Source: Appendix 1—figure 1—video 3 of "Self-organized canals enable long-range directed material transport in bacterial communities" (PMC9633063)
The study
The authors grow Pseudomonas aeruginosa PA14 colonies on soft nutrient agar (M9DCAA medium) and ask how cells, fluid and other material move within a colony, and what drives that movement. They use strains differing in flagellar and type IV pilus motility, and in biosurfactant production.

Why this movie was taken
It is a close-up time-lapse of one branch of a colony of the 'piliated' strain (PA14 flgK::Tn5), which lacks flagellar motility but keeps type IV pilus motility. On agar plates dried for longer, this strain forms branching colonies. It is a single-panel view, taken with a DSLR camera through a ×4 phase-contrast objective; there is no fluorescent marker, and the colours do not report any label. The printed clock gives time since inoculation (hh:mm), from 18:00 to 21:35. Scale bar 1 mm. The frame interval and incubation temperature for this movie are not stated.

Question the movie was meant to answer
How do the shape and internal structure of a colony branch change over several hours of growth?

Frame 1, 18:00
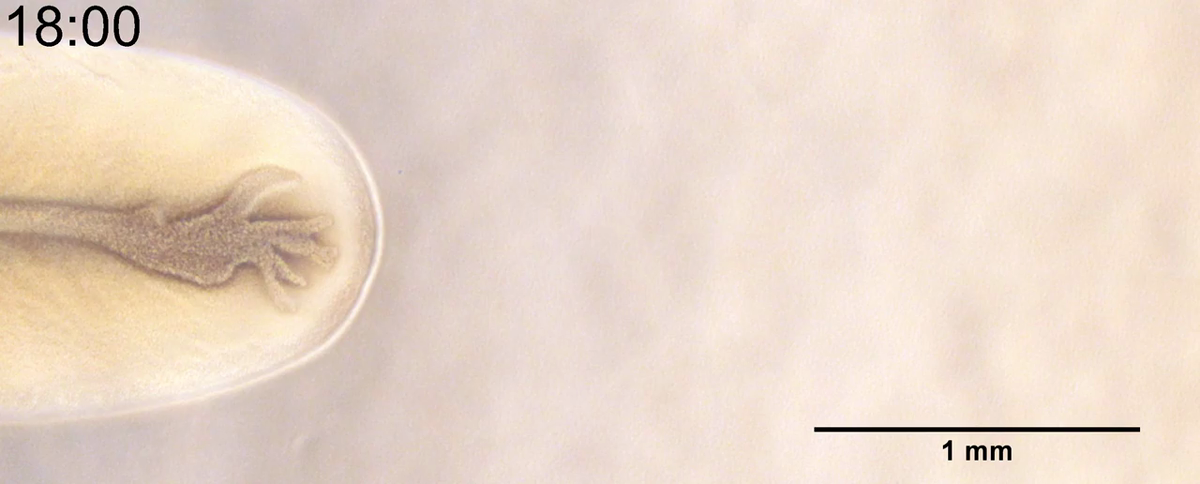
This is one branch of a *Pseudomonas aeruginosa* colony, a dense film of cells in their own fluid and secretions, spreading over soft agar. The flgK mutation removes working flagella, so the cells cannot swim; they keep type IV pili, which extend, attach and retract to pull cells along a surface. Growth adds biomass, and water drawn from the agar can swell the film. In related work, secreted rhamnolipids lower surface tension and help such colonies spread and branch, and gradients of them can pull liquid outward. The movie asks how a branch's outline and interior change over hours, and so how material might reach its tip.

At 18 h the branch is already a smooth, rounded lobe about 1.1 mm wide, with a sharp rim and no visible colony on the agar ahead. Its interior is divided: a narrow central tract runs from the older colony, widens into a granular region and splits into several fingers that stop roughly 0.15 mm short of the rim. The more uniform flanks are probably packed cells, and the tract perhaps a channel carrying cells and fluid forward. Phase contrast shows differences in thickness and refractive index, so one frame cannot establish flow, nor exclude a ridge or fold.

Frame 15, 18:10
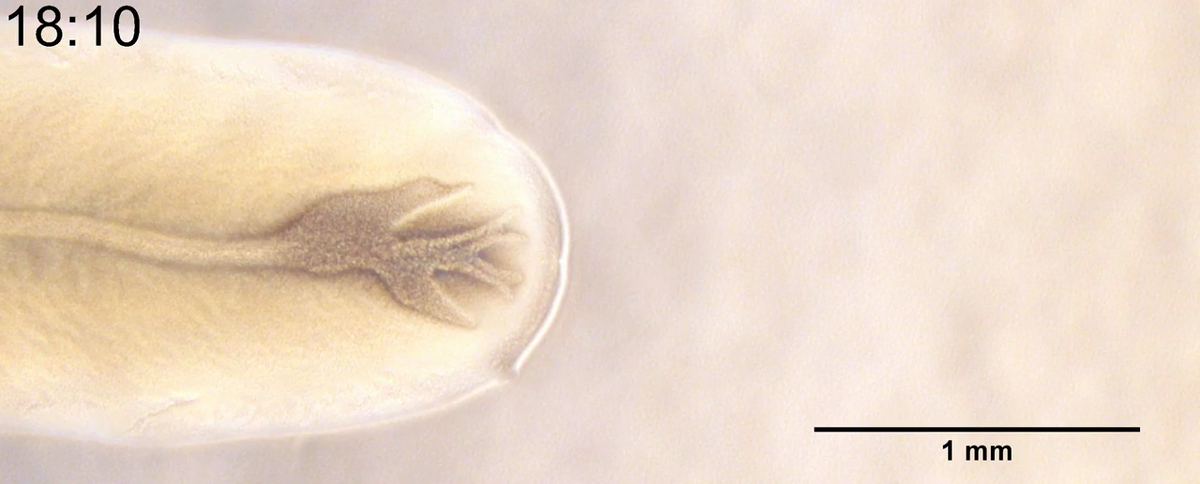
The branch is pushing its front across the agar by bulk spreading. Its tip gains about 0.58 mm in 10 minutes, roughly 1 µm/s, somewhat more in the first five minutes than in the second. Cell division is probably too slow to produce this locally, and pili pulling cells individually would hardly carry a whole film this fast, so fluid-driven flow, helped by surfactant wetting, is the likelier cause. The rim develops a kink on one side, then a cap bounded by kinks on both sides, suggesting that its edge releases unevenly from the agar.

The granular, fingered region travels with the tip and ends the interval again about 0.15 mm behind the rim, while its fingers are rearranged. Where it was wide, the flanks now border a narrow tract, so the tract lengthens by about 0.5 mm. This continual remodelling favours a flow-shaped channel feeding the tip over a fixed fold, but material moving inside it is not resolved.

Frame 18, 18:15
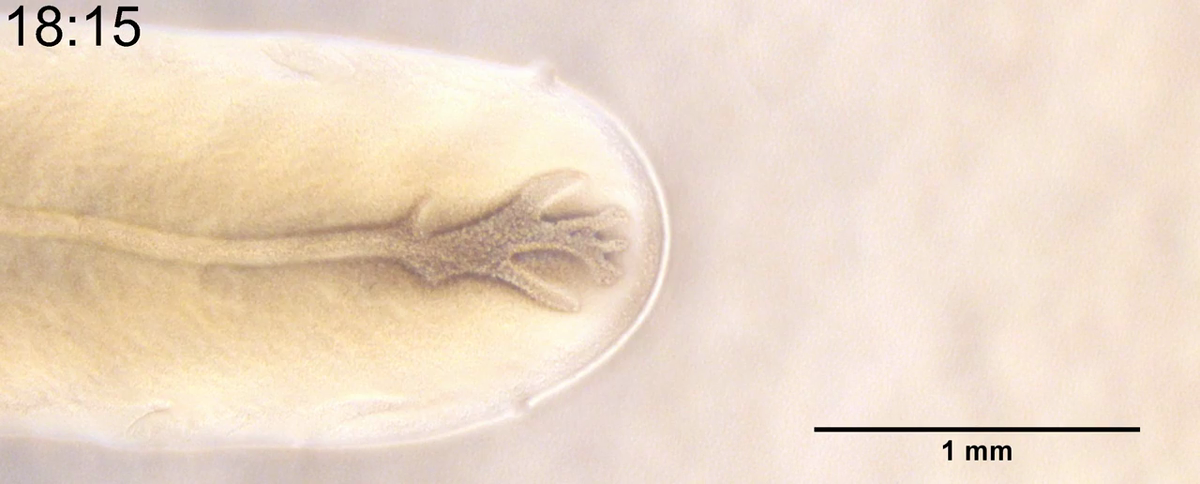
The branch keeps advancing at about 1 µm/s, its tip gaining another 0.3 mm in five minutes, so this is sustained spreading rather than a brief surge. The kinks bounding the cap have moved outward, and the cap has broadened from about 0.75 to 1 mm. The freshly wetted front is thus spreading sideways as well as forward, probably as more of the rim releases from the agar.

Inside, the fingered region again keeps pace just behind the rim while its rear closes down. Where it was nearly 0.3 mm wide, the flanks have moved in to leave a tract of about 0.08 mm. A short stub on one side and a blunt corner on the other are probably the remains of outer fingers being left behind, while the leading fingers extend forward. The tract could therefore be the trace of repeated branching at the front and pruning behind, as in a channel whose side paths close once flow favours the centre. Flow itself remains unseen.

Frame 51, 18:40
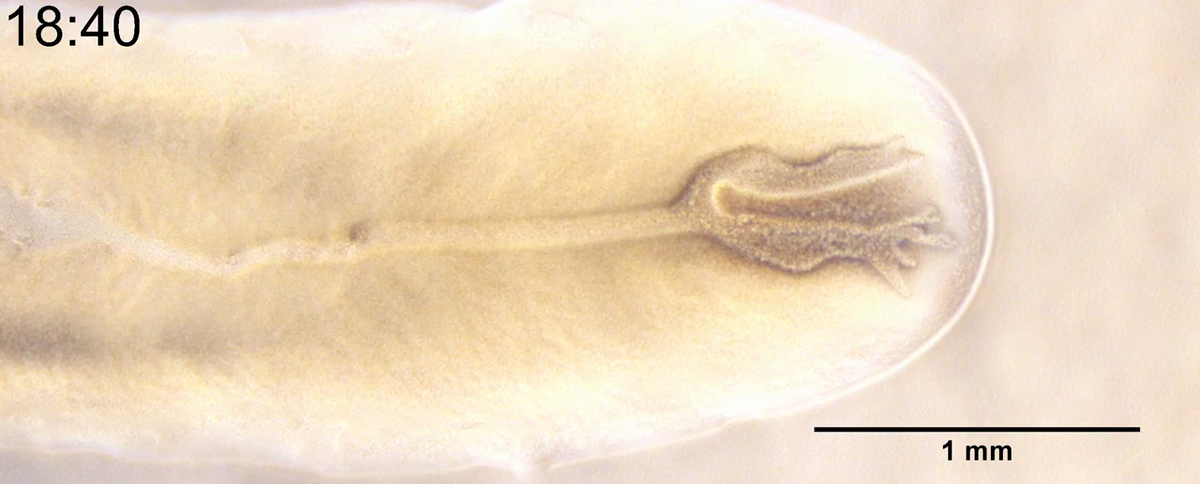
The branch still spreads as a whole but more slowly, its tip gaining about 1 mm in 25 minutes, or 0.7 µm/s on average. It is slowest between 18:20 and 18:25, when a new kink appears in the rim, then faster once that kink smooths out, which fits local pinning and release from the agar.

Inside, the many-fingered region reorganises into two main arms around an elongated island, probably of packed cells. The island's rear end creeps forward far more slowly than the tip, so it lengthens, while side fingers on one flank disappear and the wide region stretches to nearly 0.9 mm. Its rear still narrows into the tract, supporting pruning behind the front.

The older tract is not settled: it becomes wavy and kinked, and farther back it opens into a wider, pale zone. More flow could be widening a channel there, or sideways pressure from the growing flanks could be bending it; without tracked material, the frames cannot tell.

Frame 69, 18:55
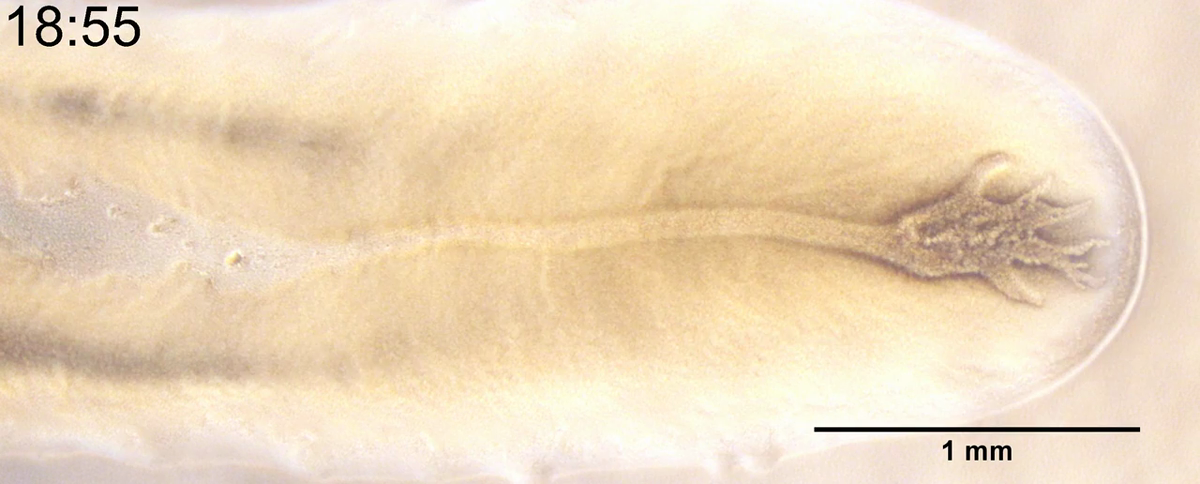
The branch is narrowing its supply to one main path. At 18:45 the side arm has thinned and the rim on that side is kinked; by 18:50 the arm is gone, its tongue of packed material has joined the flank, and the kink has smoothed out. Flow probably favoured the surviving arm, letting the other close. That arm now narrows into the tract, while new fingers reach within about 0.1 mm of the rim and a hooked stub lags beside them. The tip gains a steady 0.16 mm every five minutes, about 0.5 µm/s, slower than before.

Farther back, the pale zone widens to roughly 0.3 mm and spreads forward, taking in the kinked part of the tract. The flanks give way there, which favours widening over the lateral squeezing suggested earlier. Fluid may be accumulating or eroding packed cells: small clumps, probably cell aggregates, sit within it, but none clearly travels tipward, so flow remains unproven.

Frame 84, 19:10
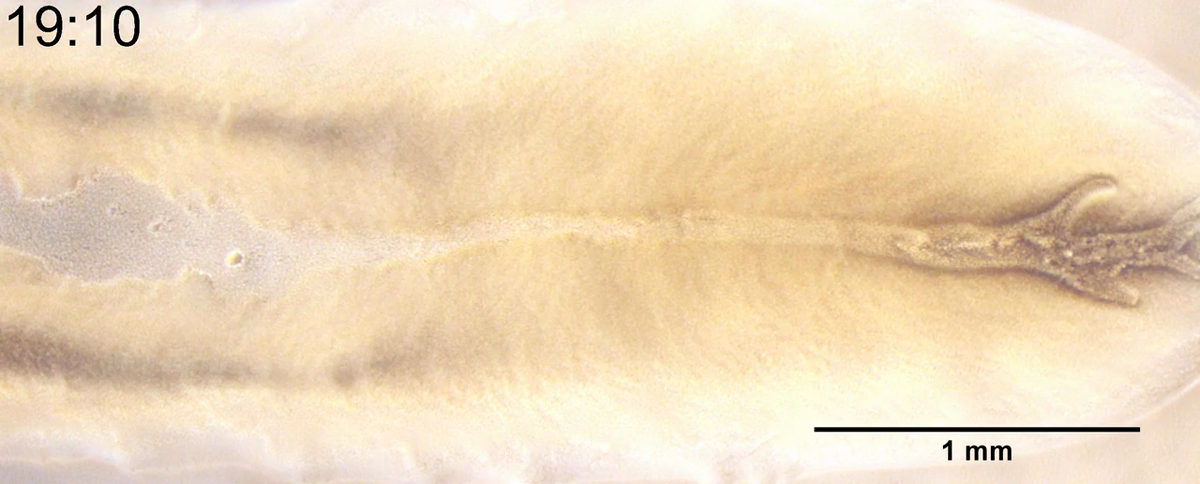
The branch is still replacing side paths with a forward one. By 19:00 the tip has gained about 0.14 mm, roughly 0.45 µm/s; it then leaves the field, so its later speed cannot be read. A broad side finger present at 19:00 has narrowed to a thin, hooked stub by 19:05 without its end retreating, and the finger on the opposite flank stops lengthening after 19:05, while the central fingers run on out of view. Behind them, the flanks close in on the grainy contents until a region once about 0.3 mm wide is less than half that. This again fits flow concentrating in the centre while blind side paths fill with cells.

Farther back, the pale zone gains sharper, scalloped edges, and the tract just ahead looks broader and less distinct. Cells there are probably eroding or detaching from the flanks. One clump stays put for the full 15 minutes, so it is probably stuck to the agar; it neither proves nor excludes flow past it.

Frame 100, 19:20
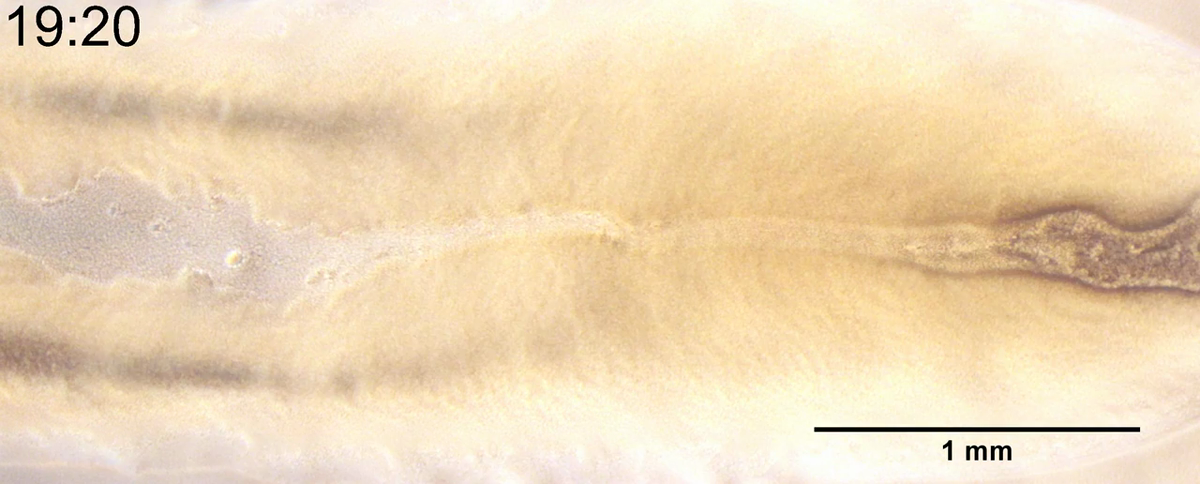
The branch finishes clearing its blind side paths and turns this stretch into a single, smooth-walled trunk. By 19:15 the finger on one flank is only a low bulge, and the hooked stub opposite has lost about half its length; by 19:20 both are gone. The stub shortens from its tip toward the trunk rather than pinching off at its base, so packed flank cells probably push into side paths that no longer carry enough flow to stay open. The trunk meanwhile widens to about 0.24 mm between 19:15 and 19:20, while the stretch behind it, where the flanks had closed in, holds near 0.15 mm. Closing behind the front is therefore local. Rising internal pressure or flow gathered from the lost fingers could widen the trunk, though neither is measured.

Farther back, the pale zone extends roughly another 0.15 mm forward, exposing fresh clumps at its margin, which supports continued erosion of packed cells. Just ahead, the tract sharpens into a step-like kink, perhaps where the flanks press unevenly; the round clump still has not moved.

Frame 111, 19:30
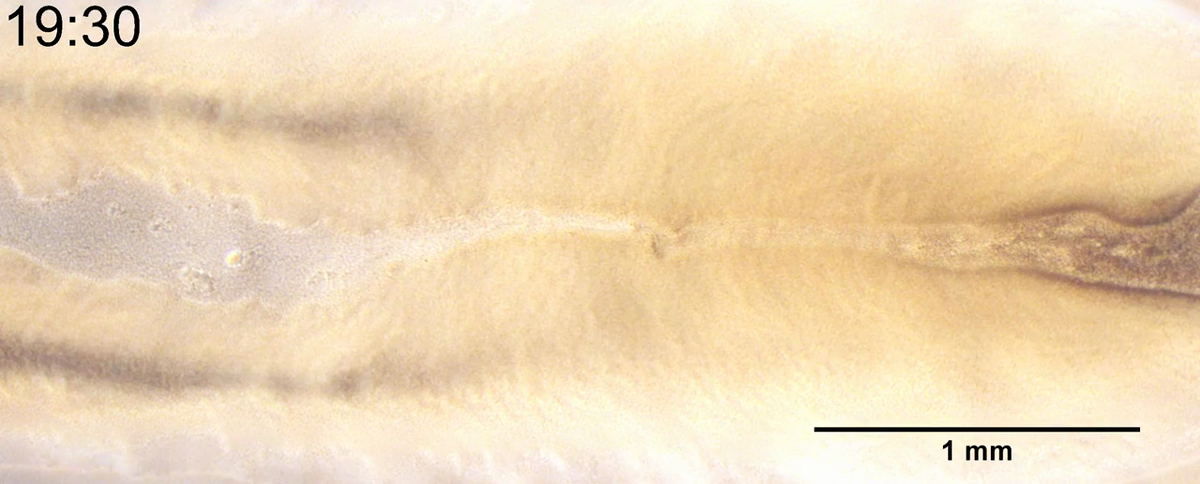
The trunk is now being held open rather than rebuilt: no new side path forms, and its walls change little while the material between them keeps rearranging. One wall keeps its bulge and constriction almost in place, the other loses a corner and straightens, and the trunk widens only slightly. The mottled pattern inside differs every five minutes, which fits cells or aggregates moving through a stable channel, but no clump can be followed, so direction and speed remain unknown.

Farther back, the flanks keep retreating from the pale zone. Two clumps that sat at its margin are now isolated within it, nearly in their old places, so they were probably left behind by erosion rather than carried there. The kink in the tract shifts about 0.1 mm tipward and sharpens, while the tract ahead of it narrows. Local pressure from the flanks alone explains this less well; the tract may be opening from behind, or material being pushed forward may be jamming there.

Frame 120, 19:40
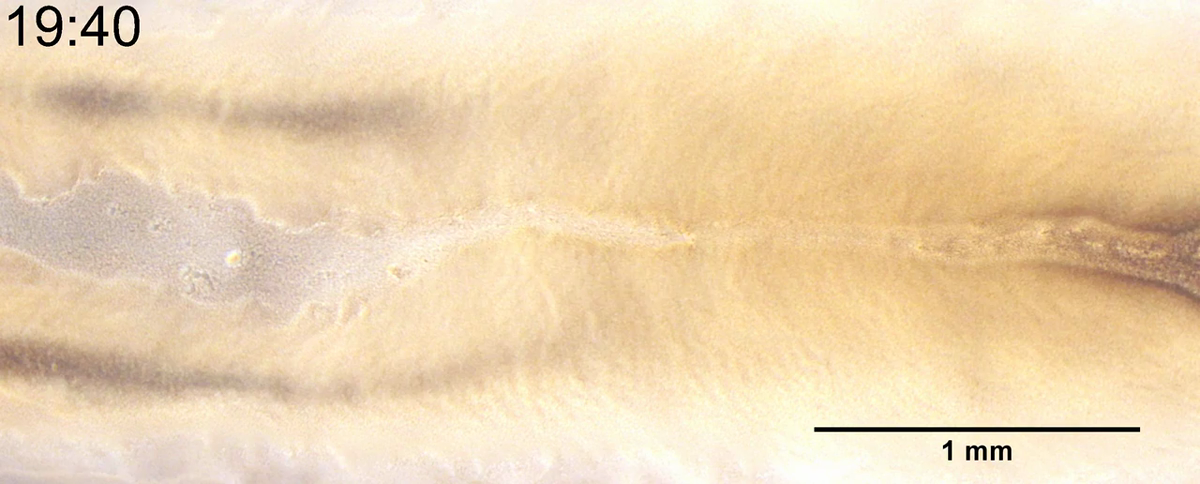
The trunk is being squeezed from one side as the flanks keep closing in behind the front. Its straighter wall moves inward while the bulged wall hardly moves, so the trunk narrows from roughly 0.22 to 0.17 mm. The constriction drifts about 0.1 mm tipward while the bulge stays almost fixed, so the wall is being reshaped rather than carried forward whole. Falling internal pressure or packed flank cells pushing in could both explain this. The grainy contents still differ at each time point, without showing flow direction.

Farther back, the kink advances another 0.1 mm or so, but now smooths into a tapered end, and the tract ahead becomes fainter. This weakens the jamming idea and fits the paler path opening forward from behind. The pale zone's margin becomes more ragged and exposes a new clump on one side, while the round clump stays put, consistent with continuing local erosion.

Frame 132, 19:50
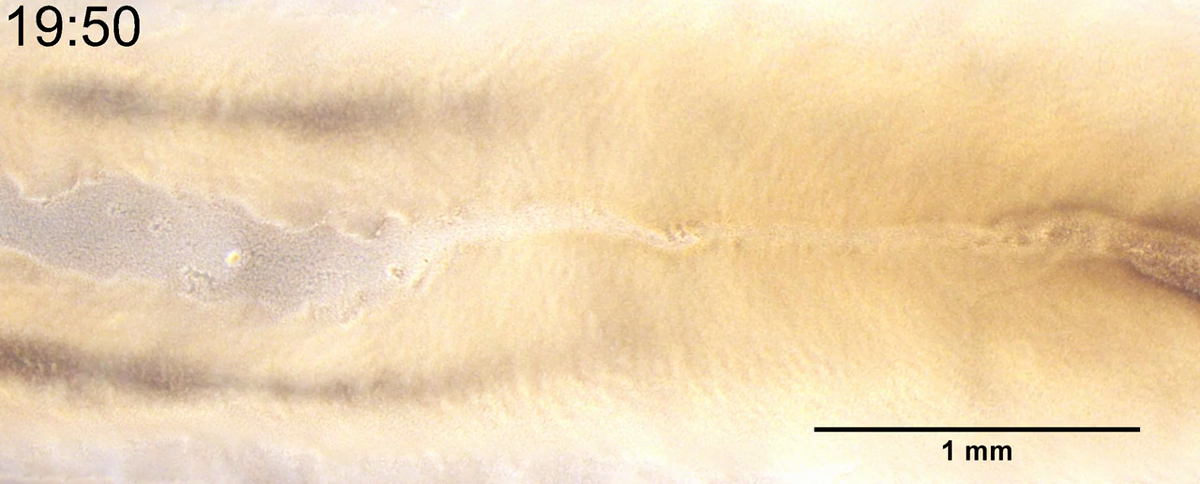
The trunk is turning into narrow tract from behind, so the flanks keep closing in the wake of the front. The rear of its grainy region moves roughly 0.2 mm tipward. By 19:45 a step separates the bulge from the narrower tract behind it, and by 19:50 the opposite wall has bent inward into a corner. At the bulge itself the trunk stays near 0.16 mm wide. The squeezing is therefore local, which argues against a simple pressure drop along the whole trunk.

Farther back, the pale path stops lengthening: its tapered end stays in place while the path behind broadens slightly and smooths into an arch. A clump visible in this arch at 19:45 is gone by 19:50, when a cluster sits at the tapered end. Flow may have carried aggregates there until they lodged at the narrowing, but erosion could also have exposed a new cluster, and the five-minute steps cannot link the two. The round clump still does not move.

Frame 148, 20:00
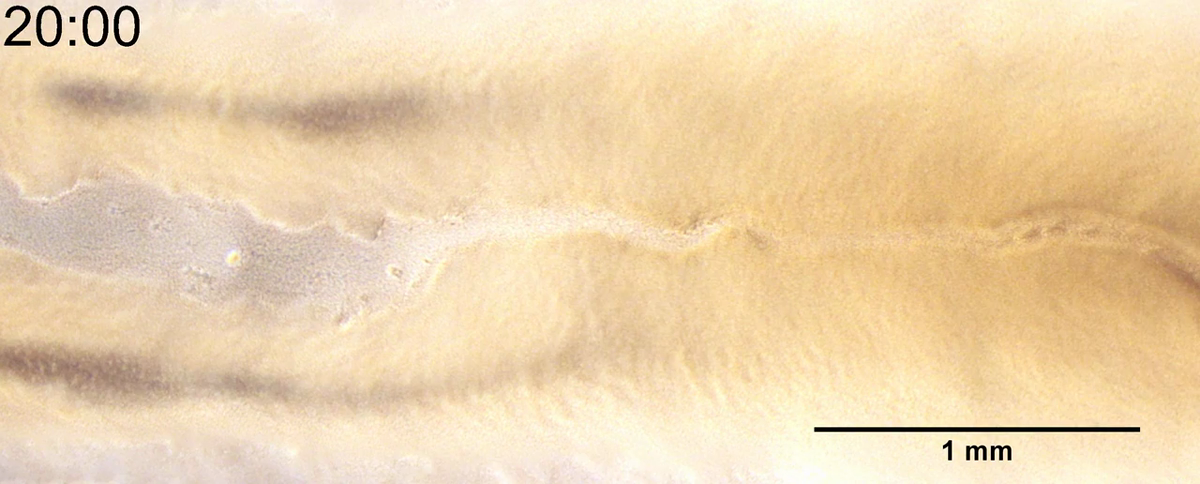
The branch is squeezing this stretch of trunk down into narrow tract, and one wall does most of the moving. The straighter wall pushes in while the arched wall opposite keeps its place, so at the bulge the trunk narrows from about 0.16 to 0.11 mm, nearly all by 19:55. Its coarse grain retreats tipward, and what remains is drawn into streaks and lens-shaped patches along its axis. Packed flank cells probably bulge into a path whose contents are draining or thinning; shear from forward flow could align the remaining aggregates, but so could compression between the walls, and no patch can be tracked.

Farther back, the pale path opens forward again by about 0.15 mm, bending sideways into a new kink, so the halt reported last time was only a pause. The cluster at its old end is now scattered along the margin, which weakens the idea that it plugged the path. The wide pale zone scarcely changes and its round clump stays put, so opening is now concentrated at its leading end.

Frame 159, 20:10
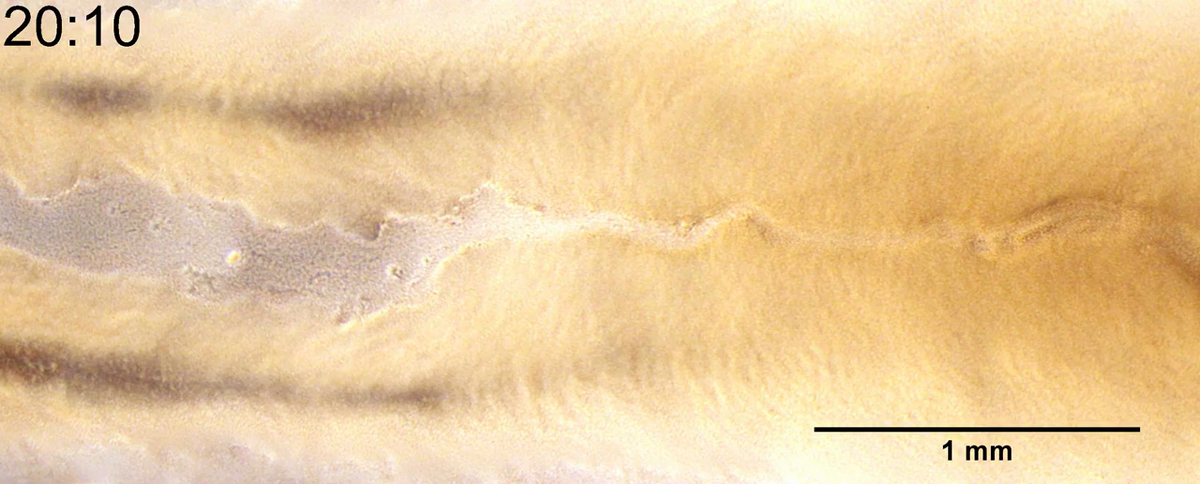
The branch is widening its pale zone forward again, with packed flank cells giving way where that zone funnels into the pale path. Most of this happens by 20:05: one margin retreats into a ragged peak, the path there widens from about 0.1 to nearly 0.2 mm, and clumps are newly exposed along the edge. Opening has thus shifted back from the path's leading end to its entrance. Local detachment fits better than general swelling, because just ahead the path stays narrow and the wide zone behind hardly changes. The round clump still has not moved.

At the leading end, the kink shifts less than 0.1 mm tipward and sharpens, while the tract beyond it thins. Nearer the tip, the remaining trunk contents gather into fewer, longer streaks along the arched wall, and the grainy path beyond fades, consistent with continued draining or compression. Contrast also rises across the whole image by 20:10, so coarser mottling in the pale zone need not mean new cell aggregates.

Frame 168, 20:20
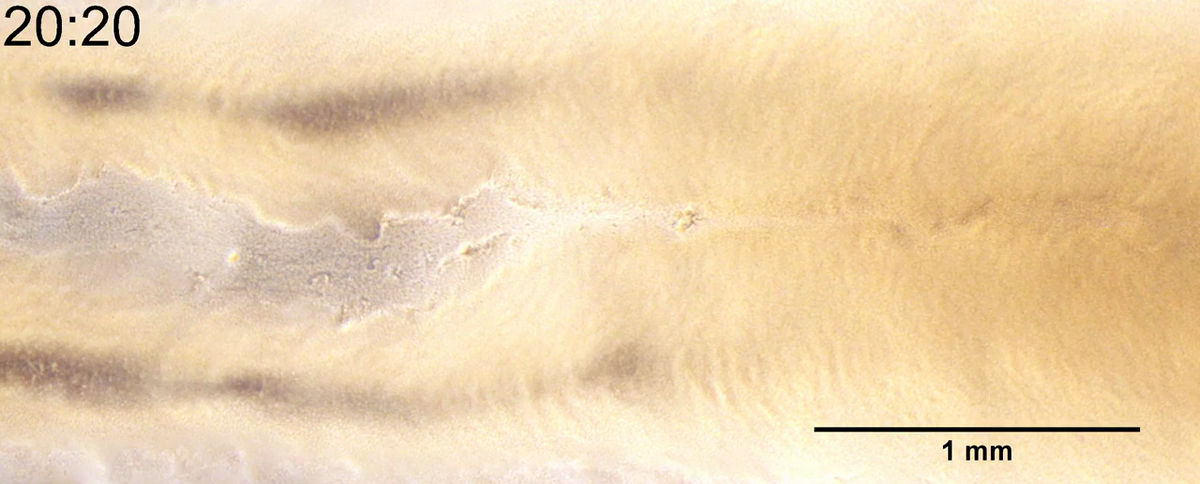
The branch pushes its pale path toward the tip, faster than before. The kink at its leading end, almost still until now, is replaced by a crease about 0.2 mm farther tipward at 20:15 and another 0.2 mm on at 20:20, and the path straightens behind it. If these creases are one fold, it advances at about 0.7 µm/s; fluid or cells pressing forward probably unfold the seam between the packed flanks. The brightest stretch ends at 20:20 at a cluster about 0.2 mm behind the old kink, but a fainter path continues past it toward the new crease. Nearer the tip, the trunk's streaks thin and break up, perhaps as the last contents drain or are pushed on. Image contrast drops by 20:15, which exaggerates the fading but not the crease's shift.

Farther back, the pale zone both opens and fills. At its funnel, one margin breaks up and recedes, leaving ragged strips behind, consistent with continued detachment. Along the older margin on the same side, a hazy layer creeps inward, mostly after 20:15, blurring the sharp edge and covering most of a clump there. Cells are probably spreading back in, or a thin film is flowing over the bare area. The round clump stays put.

